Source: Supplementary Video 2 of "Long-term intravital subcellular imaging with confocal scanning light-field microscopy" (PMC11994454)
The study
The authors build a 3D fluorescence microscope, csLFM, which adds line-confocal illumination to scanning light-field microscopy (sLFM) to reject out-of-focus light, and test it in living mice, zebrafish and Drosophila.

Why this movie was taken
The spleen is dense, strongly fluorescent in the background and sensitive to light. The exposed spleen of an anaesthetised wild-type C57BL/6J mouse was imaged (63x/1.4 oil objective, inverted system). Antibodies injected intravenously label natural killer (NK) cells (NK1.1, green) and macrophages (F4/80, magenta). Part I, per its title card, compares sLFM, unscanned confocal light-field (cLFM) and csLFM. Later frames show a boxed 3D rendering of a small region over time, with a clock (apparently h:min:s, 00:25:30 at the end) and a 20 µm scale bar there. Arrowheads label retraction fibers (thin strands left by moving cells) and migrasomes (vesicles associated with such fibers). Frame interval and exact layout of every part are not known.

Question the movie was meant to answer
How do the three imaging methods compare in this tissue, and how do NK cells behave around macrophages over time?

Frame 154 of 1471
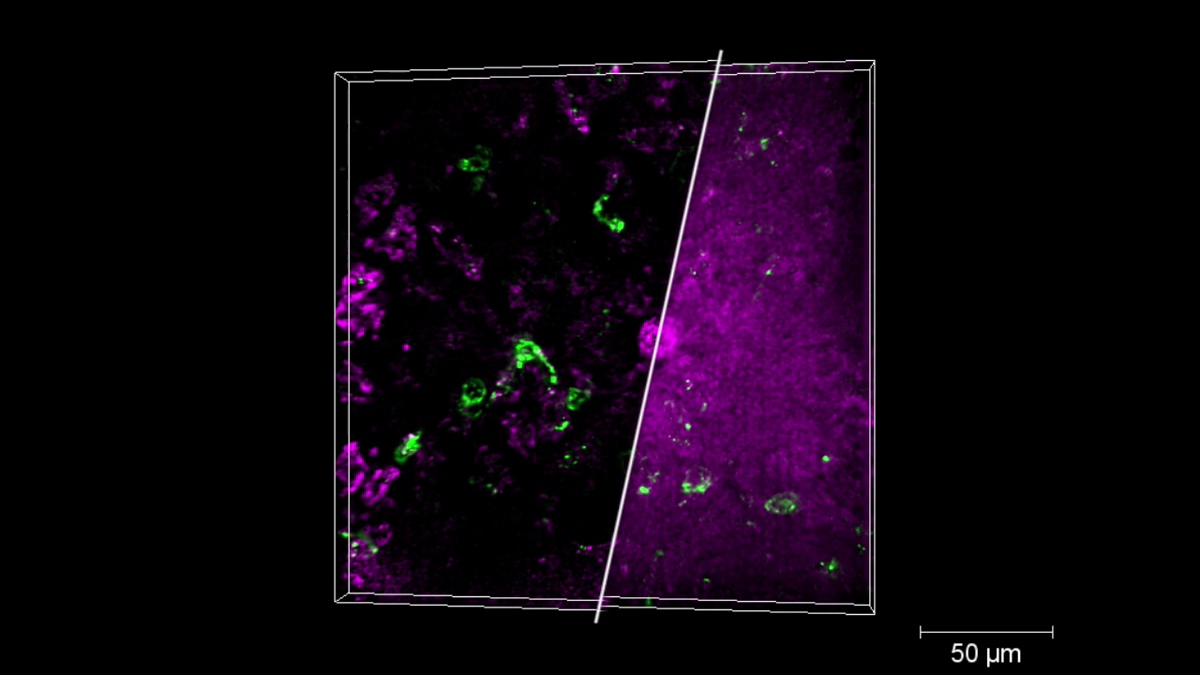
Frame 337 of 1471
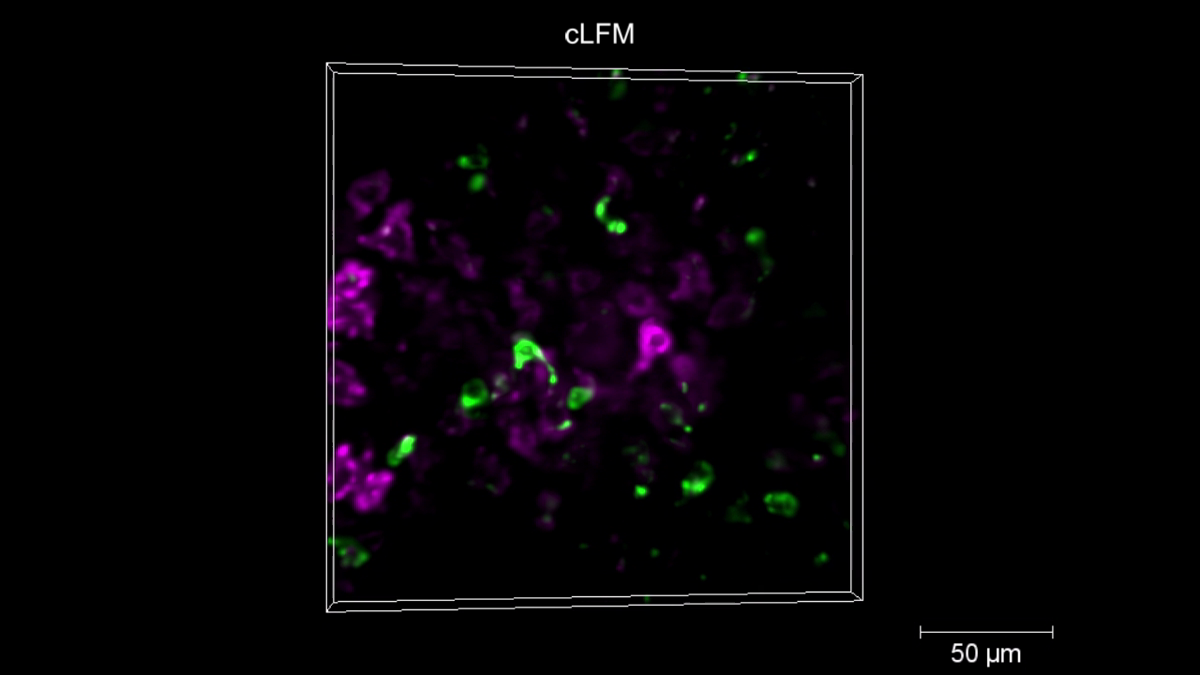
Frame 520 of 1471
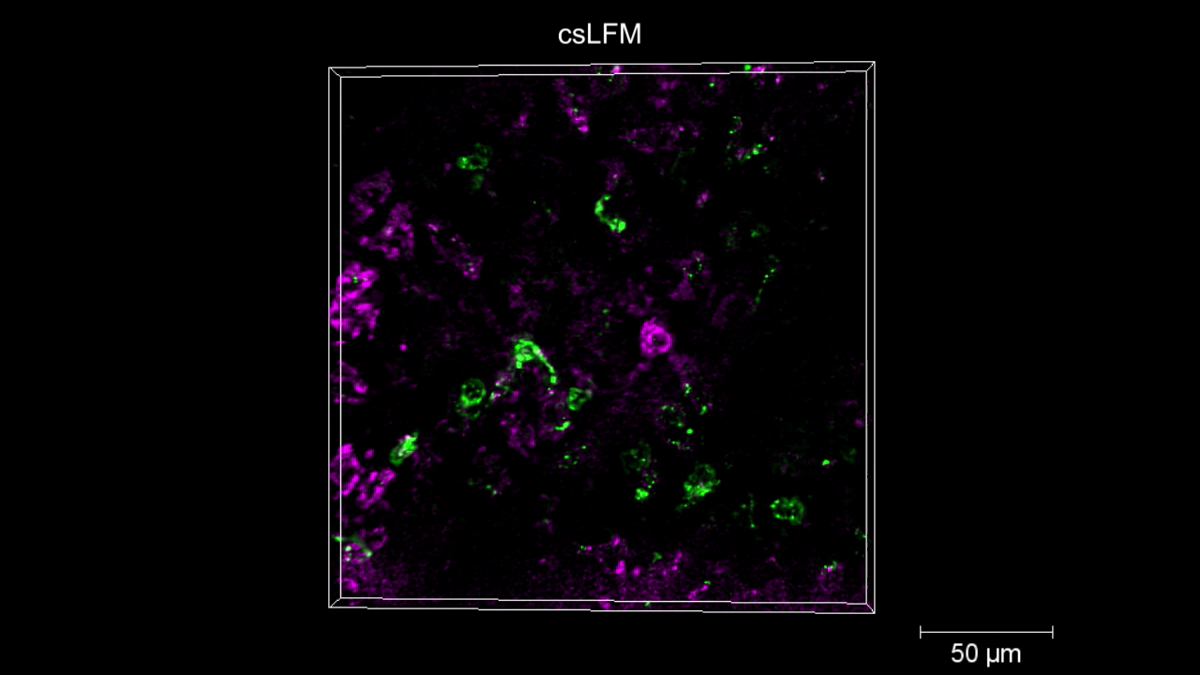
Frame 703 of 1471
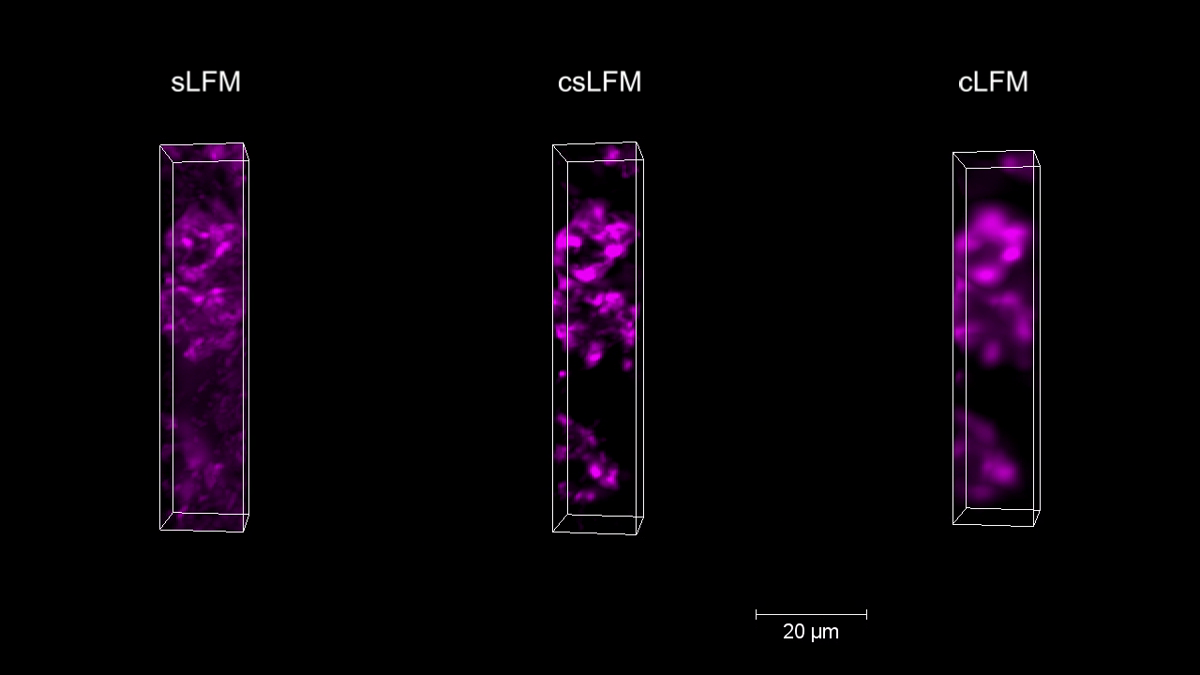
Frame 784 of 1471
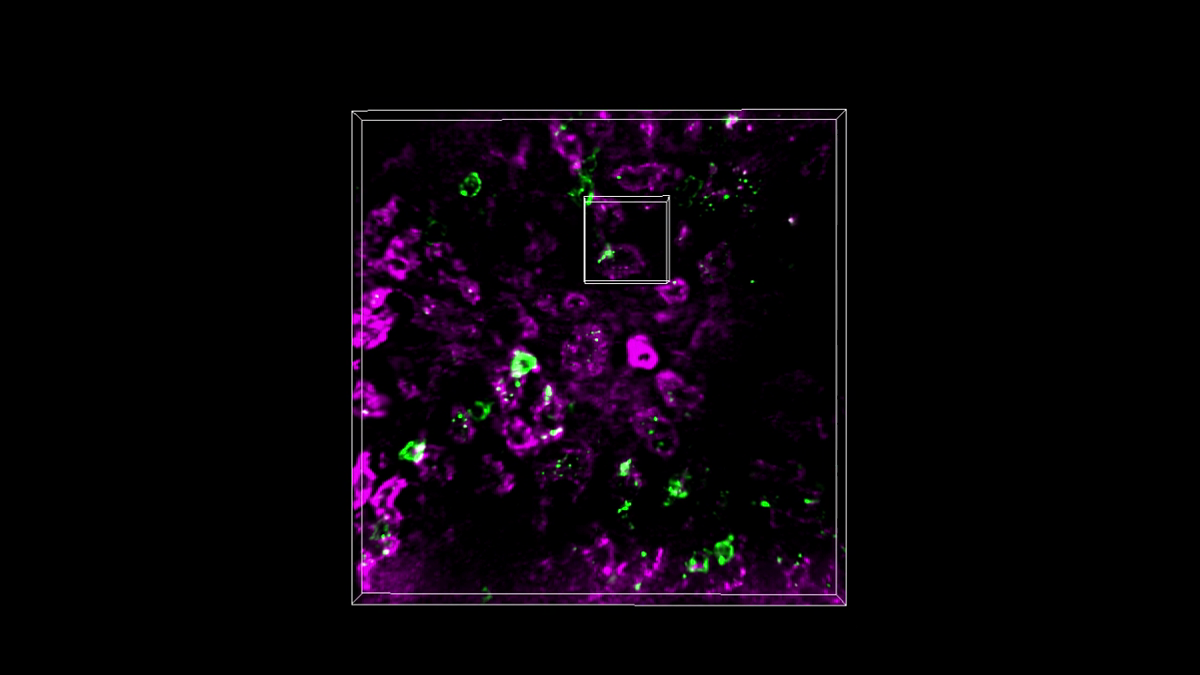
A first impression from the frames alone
Some NK cells appear to stay put across all overviews while others crawl past macrophages. Seen: using the bright F4/80 ring cell as a landmark, an NK1.1 cell recurs at nearly the same offset in Part I (frames 154-541), the overview before the first passage (784) and the one before the second (1165). By my rough estimate on the overview scale, one lies about 65-70 µm diagonally away each time, one about 100 µm away at the edge macrophages, and one about 45-50 µm away on a macrophage cluster. The last two also have matches in the undated overview (1081). This corrects note 6, which said the NK cells had changed places: at least three may not have. Inference: the spleen may hold sessile, macrophage-associated NK cells beside motile ones, or different cells may reuse the same niche. The two annotated passages may therefore not be typical NK behaviour.

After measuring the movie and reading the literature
Some spleen NK cells linger while others crawl
In one living mouse spleen, two of three natural killer cells said to stay put were found within about 5 µm of the same spot in all four snapshots and the third had vanished by the last, which fits ordinary stop-and-go movement and does not show a sessile kind of cell.

What cannot be tested comes first: the movie gives four frozen full-field moments of one spleen and no tracks between them, so whether one cell stays in a spot, what type it is and why it stops are all inference.

The overviews are t = 0 (Part I), 12:00, about 14-14:30, and an undated zoom-out probably after 26:00. The three imaging modes of Part I are one moment.

Registered on macrophages alone, landmarks agree to about 1 µm, 2.4 µm at the 90th percentile in the late view. Three of three named NK cells recur within 5 µm at the dated moments. Two of three also recur in the late view. The third, the isolated ring cell, is gone, with no green body within 60 µm. "Across all overviews" is therefore true for two cells. Seven of eight t = 0 bodies have a green match at 12 min and three of eight late, far above chance (0.2-0.4), but several matches are small remnants.

The "macrophage-associated" part did not pass a test. The F4/80-positive share of the shell around the edge cell is at chance and around the isolated cell zero; around the cluster cell it is above average but within the random 95% range. 

The simplest reading is stop-and-go crawling. One passage-1 cell holds within about 5 µm for about 3 min, then covers about 13 µm in 2 min. Site reuse is a real rival: the same macrophage had an NK body at t = 0, only small remnants at 12-14 min, and an NK cell again at 20-23 min. The two persistent cells were never seen to leave, so a sessile minority is not excluded, only unproven.

The passages read do not state this, but Fig. 2h's kymograph shows held NK bands beside steep streaks, with the caution that it shows one axis only. Elsewhere, spleen imaging with the same i.v. markers proposed sessile, slow and fast leukocytes (PMC9755845), and human NK cells spend most time in arrest periods in vitro (PMC3945532). What is left is a small new instance of known behaviour.

One useful correction: the passage "20 µm" bar gives a 71 µm box, while the overview and Fig. 3d both give about 35 µm, so speeds read from it would be doubled. As the first reader said, the passages show chosen crawling cells and need not be typical. Tracking the 30 s volumes (82 points) would settle the question.

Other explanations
1. A stable sessile macrophage-associated NK or ILC1-like subset (about 7%). For: B and C recur in 4 of 4 snapshots. Against: A leaves; shell contact with F4/80 is at chance for C, zero for A and not beyond the random 95th percentile for B; no subset markers.
2. Different cells reusing one site (about 15% as the main cause). For: at the box-1 macrophage a whole NK body at t = 0 (X, 73 µm²) is replaced by small green remnants at 12 and 14 min (26-34 µm²) and an NK cell is there again at 20-23 min, so reuse happens in 1 place. A second NK cell appears beside C only in the late view. Against: similar outline and brightness of B and C, judged by eye.
3. B and C are dying cells or NK1.1 label bound or taken up by macrophages (about 8%). For: 0.40-0.69 of their area is also F4/80+, but bleed-through or saturation would look the same. Against: full ring outlines that remodel.
4. Same moment repeated, or a rendering artefact: rejected for the four volumes (other cells vanish or appear; t = 0 and the clocks differ).

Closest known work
Nearest: PMC9755845 (opened, passages). Confocal intravital mouse spleen with i.v. NK1.1 and F4/80 antibodies and tracking; macrophages mostly sessile, lymphoid cells including NK faster, and the authors suggest sessile, slow- and fast-moving spleen leukocytes. Left as new: only that particular NK1.1+ cells recur in place over snapshots here (3 of 3 named to about 14 min, 2 of 3 late).
PMC3945532 (opened, passages): human NK cells in microwells, 89% (resting) or 71% (activated) of time in transient migration arrest periods; same stop-and-go, in vitro.
PMC5009809 (opened, passages): lymph-node NK cells, motile and "touch and go" with dendritic cells at steady state, longer contacts after LPS; other organ and partner.
PMC7527534 (opened, passages): review; whether liver-resident NK cells patrol is unknown.
PMC6650390 (not opened, abstract only): differing motility of individual NK cells in collagen.

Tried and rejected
Macrophage-contact test against random placement: did not support anchoring on macrophages. Counting all green blobs within 5 µm: inflated by static puncta, repeated on whole bodies, where some matches are still remnants. Passage-2 threshold tracking fragmented, no speed quoted. Passage-1 blob merges with puncta at 20-23 min, so the pause distance is approximate. Passage bar rejected for speeds (two-fold conflict). Literature: 7 searches found no paper on arrested NK cells on splenic macrophages; titles and abstracts of open papers only. Positions are projections; motion in z is invisible.

